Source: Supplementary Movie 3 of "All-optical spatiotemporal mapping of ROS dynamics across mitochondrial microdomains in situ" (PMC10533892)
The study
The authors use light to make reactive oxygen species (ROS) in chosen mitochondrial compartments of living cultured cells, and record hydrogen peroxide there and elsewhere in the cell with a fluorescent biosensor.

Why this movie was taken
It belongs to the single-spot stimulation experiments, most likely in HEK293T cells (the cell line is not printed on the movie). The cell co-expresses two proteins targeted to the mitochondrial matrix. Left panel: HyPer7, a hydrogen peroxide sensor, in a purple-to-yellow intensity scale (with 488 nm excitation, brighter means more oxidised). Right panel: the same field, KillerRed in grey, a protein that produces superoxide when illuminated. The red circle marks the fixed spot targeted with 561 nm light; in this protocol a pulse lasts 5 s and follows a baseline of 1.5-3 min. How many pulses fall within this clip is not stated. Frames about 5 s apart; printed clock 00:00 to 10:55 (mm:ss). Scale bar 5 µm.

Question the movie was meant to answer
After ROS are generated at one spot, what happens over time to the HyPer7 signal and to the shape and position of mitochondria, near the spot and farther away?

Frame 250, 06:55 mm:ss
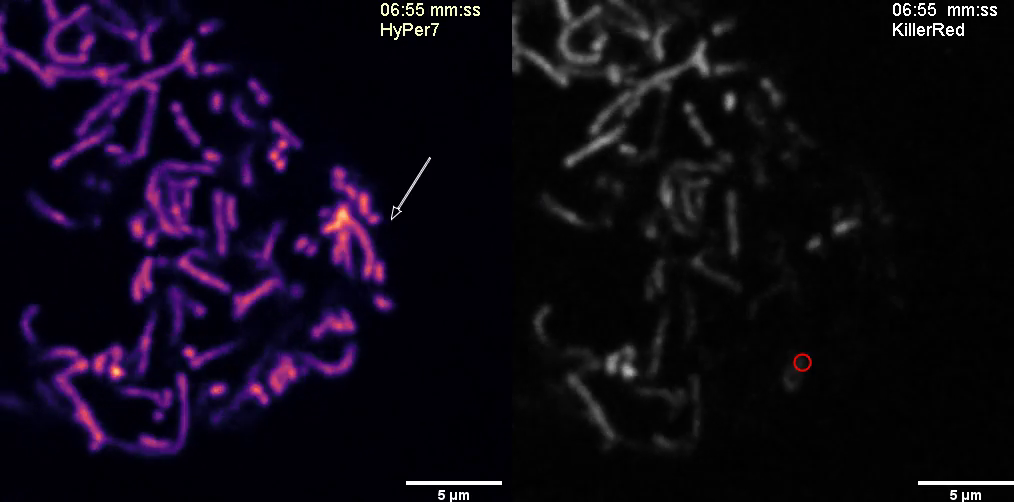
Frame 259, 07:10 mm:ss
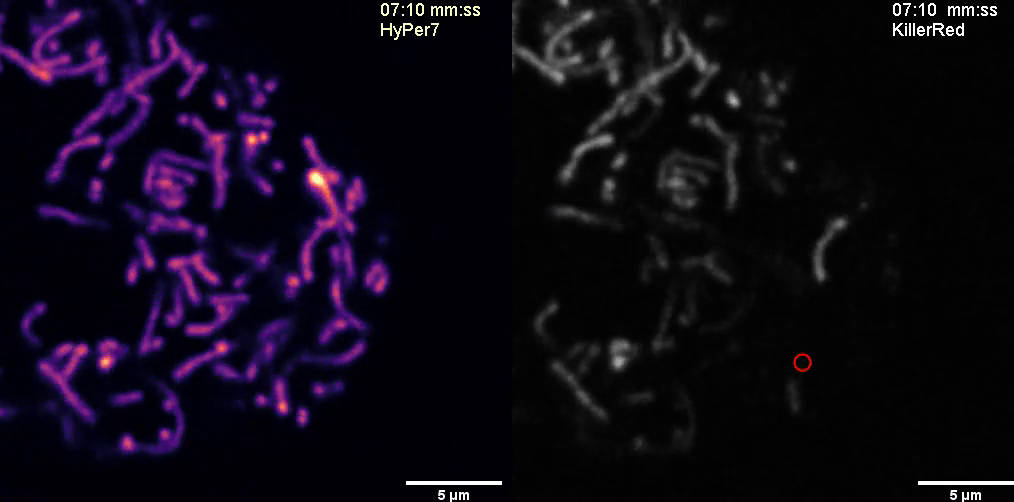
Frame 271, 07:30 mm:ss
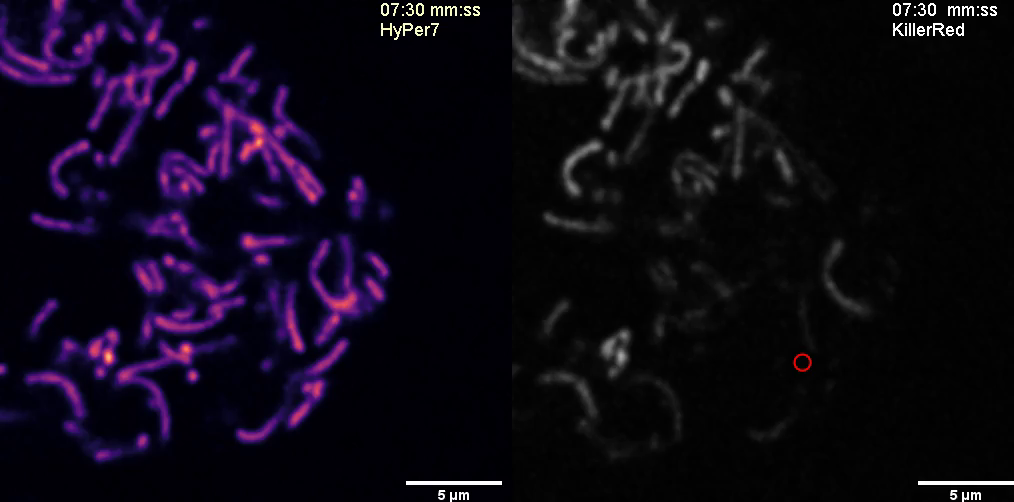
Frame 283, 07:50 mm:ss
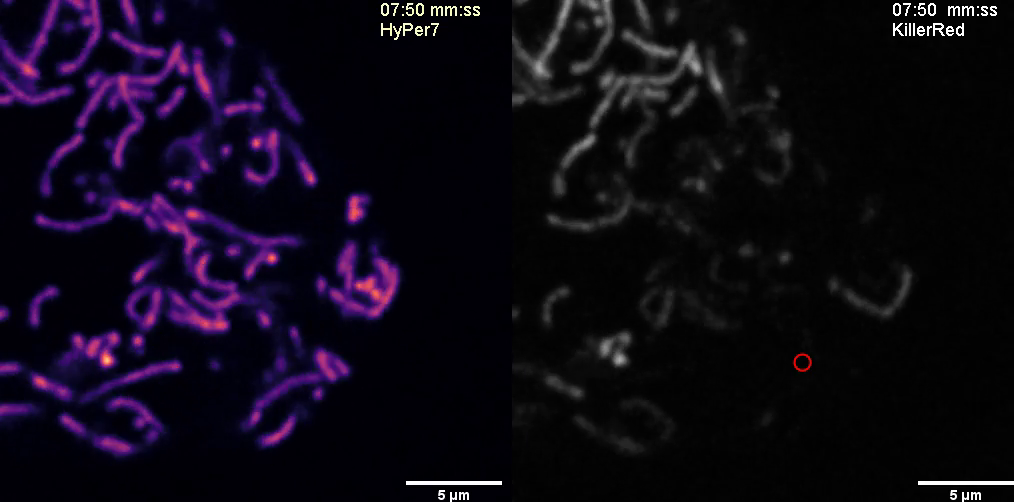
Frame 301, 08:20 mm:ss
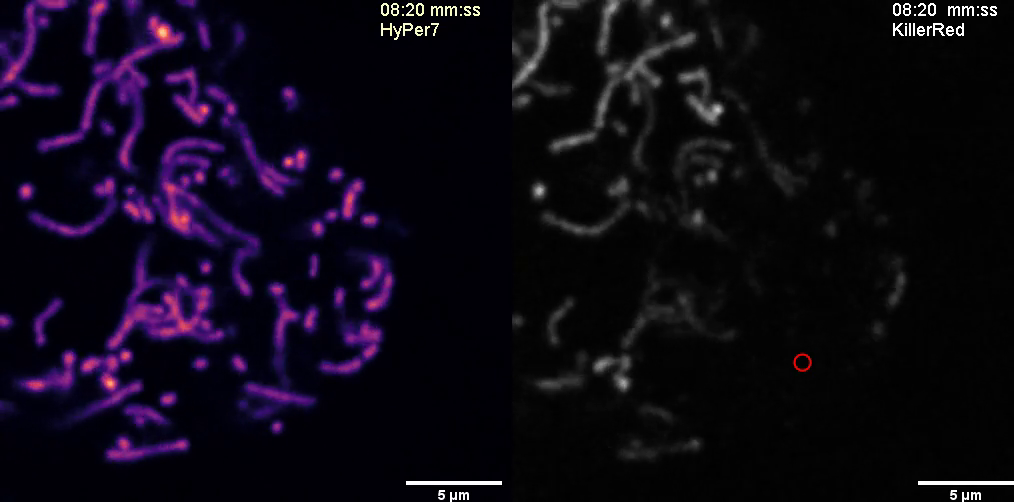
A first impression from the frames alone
After the second pulse, successive HyPer7 hotspots appear mostly farther from the target, as if a redox state were carried or relayed. Seen: the brightest organelles are on the edge about 6-8 µm from the spot around 06:45, about 11-12 µm at 07:20-07:25, about 18 µm at 08:10-08:45, and 14-15 µm at 09:55. The first three are ordered outward over roughly 90 s. Each site is one organelle or a tight group, with no front through the tissue of tubules between them. Inference: this could be transport of oxidised mitochondria, a contact relay from organelle to organelle (ROS-induced ROS release is known in other cells), or unrelated crowding events linked by eye and by the arrows. The last site breaks the outward order. Crowding explains much of the first and fourth sites, so the ordered sequence is the open question rather than any single peak.

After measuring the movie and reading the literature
Bright mitochondria are carried along the cell edge
In one cell, the first two bright spots after the second light pulse are a single cluster of mitochondria sliding along the cell edge, the third is a separate moving, partly bleached mitochondrion, and the fourth is mostly a crowd of unbleached ones; mitochondria in this cell were already moving unusually fast before any pulse.

All four hotspots are present in the one cell of this movie (4 of 4), but only some are linked. No redox-insensitive marker, actin label, 3D stack or second cell is available, so cause, mechanism and true oxidation are untested.

Sites 1 and 2 are one object. A cluster slides along the cell edge at 0.13-0.25 µm/s, from 3.9 µm at 06:30 to 10.8 µm at 07:20. Site 3 comes into focus 18 µm away at 08:05-08:10 and moves as well. Its passage from site 2 was looked for and not seen. Sites 3 and 4 are joined only by hand-seeded peaks and one tubule followed by eye. The outward order is therefore partly real motion, and partly separate events along a curved cell edge.

KillerRed bleaching acts as a tag. The hub's KillerRed/HyPer7 is 0.04-0.07 at 8 of 11 time points, like the target region; at the other times unbleached organelles are mixed in or overlapping. Site 3 is 0.19-0.47 at 9 of 9 time points, against 0.72-0.96 around it, so it is a bleached or diluted organelle among unbleached ones. Site 4 is 0.65-0.79, no lower than its surroundings: mostly a crowd of unbleached mitochondria with coverage up to 0.90. Carriage fits sites 1 to 3 better than a relay; site 4 needs neither.

Whether ROS caused the motion is open. Against: 5-s pattern overlap is 0.52 before the first pulse and 0.51-0.56 after the second, while single cells in Movies 1 and 2 give 0.68-0.78. For: the bright moving ridge exceeds all 200 shuffles only after pulse 2, and bleached mitochondria turn over faster than unbleached ones, though they did so before pulse 2 too. Also against a single circulating sweep: occupancy ridges exist before any pulse and the strongest at 350-480 s runs backwards, and shear variance peaks at zero velocity.

The source paper already says oxidised mitochondria are trafficked to distal regions, in 1-3% of stimulations, and a reviewer noted the lack of numbers. Fig. 1 shows pooled groups only; Fig. 5 and the supplementary figures were not opened as images. Circling actin waves are a lead, slower than this cluster and not imaged here. What remains as new is modest: a measured track, the bleach tag, and the warning that this cell was already unusually motile before stimulation.

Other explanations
1. Authors' reading, ROS induces motility of oxidised mitochondria: about 30% that ROS contributed to the timing or motion. For: the bright ridge begins after pulse 2; bleached mitochondria turn over faster than unbleached ones (persistence 0.63 vs 0.84 at 06:05-07:30). Against: bleached ones were as mobile before pulse 2 (0.54-0.61), whole-field turnover did not rise, and the classes differ in position and size. No unstimulated cell this motile exists for comparison.
2. Contact relay or ROS-induced ROS release: about 10%. Not needed for sites 1-2; site 3 is KillerRed-poor, which a relay into naive organelles does not predict. Site 4 could be a relay but crowding covers it. Not excluded, since oxidation is not measured.
3. Unrelated events joined by eye and arrows: unlikely for sites 1-2 (about 10%), about 50% for the 2-3 link, about 40% for 3-4.
4. Overlap or focus artefact in brightness: moving objects are real, but overlap likely supplies part of every peak. Isolated bleached tubules do not brighten as a class after pulse 2 (medians 61 after pulse 1, then 64, 61, 66, 68).
Rivals concern different links and can coexist.

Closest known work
PMC10533892 (source, opened) is nearest: it already reports the carriage of oxidised mitochondria. Left as new here: the track and speed of the sites 1-2 cluster, KillerRed as a bleach tag showing site 4 to be mainly unbleached, and high motility before pulse 1.
PMC5056443 (opened, passages): actin cycles round mitochondrial subpopulations in HeLa cells, sometimes persistently in one direction, about 14 min per cycle, with content mixing. Resemblance: movement round the cell. Differs: actin was imaged, and mitochondria are fragmented locally rather than shown as a carried cluster.
PMC11076292 (opened, passages): interphase wave 3.7 µm/min, 5.6 with adavosertib; metaphase wave drives motility bursts. Our cluster is 8-15 µm/min and no actin was seen, so the resemblance is only a lead.
PMC3150422 (listing only): inter-mitochondrial ROS-induced ROS release; not tested here.

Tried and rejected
Inferno palette fit poorly, magma used. A check gave no output and was redone. Measurements against or not supporting my reading: (a) automatic linking gave net displacements up to 11.7 µm in unstimulated Movie 2, slowly and with probable identity swaps, and 7.1 µm for the hub here, so displacement alone is not special; (b) occupancy shear variance peaked at zero velocity in every window; (c) occupancy ridges were significant before pulse 1 (0 of 200 shuffles) and ran in the opposite direction at 350-480 s; (d) maximum-HyPer7 ridges were weakly significant before pulse 2; (e) bleached organelles turn over faster than unbleached ones; (f) Jaccard comparisons across movies are not matched for brightness, expression or mitochondrial size, one cell each; (g) waypoints in a check were hand-seeded. HyPer7/KillerRed cannot normalise thickness because KillerRed is bleached. Tubule brightness by KillerRed class is confounded by expression. Actin could not be tested.

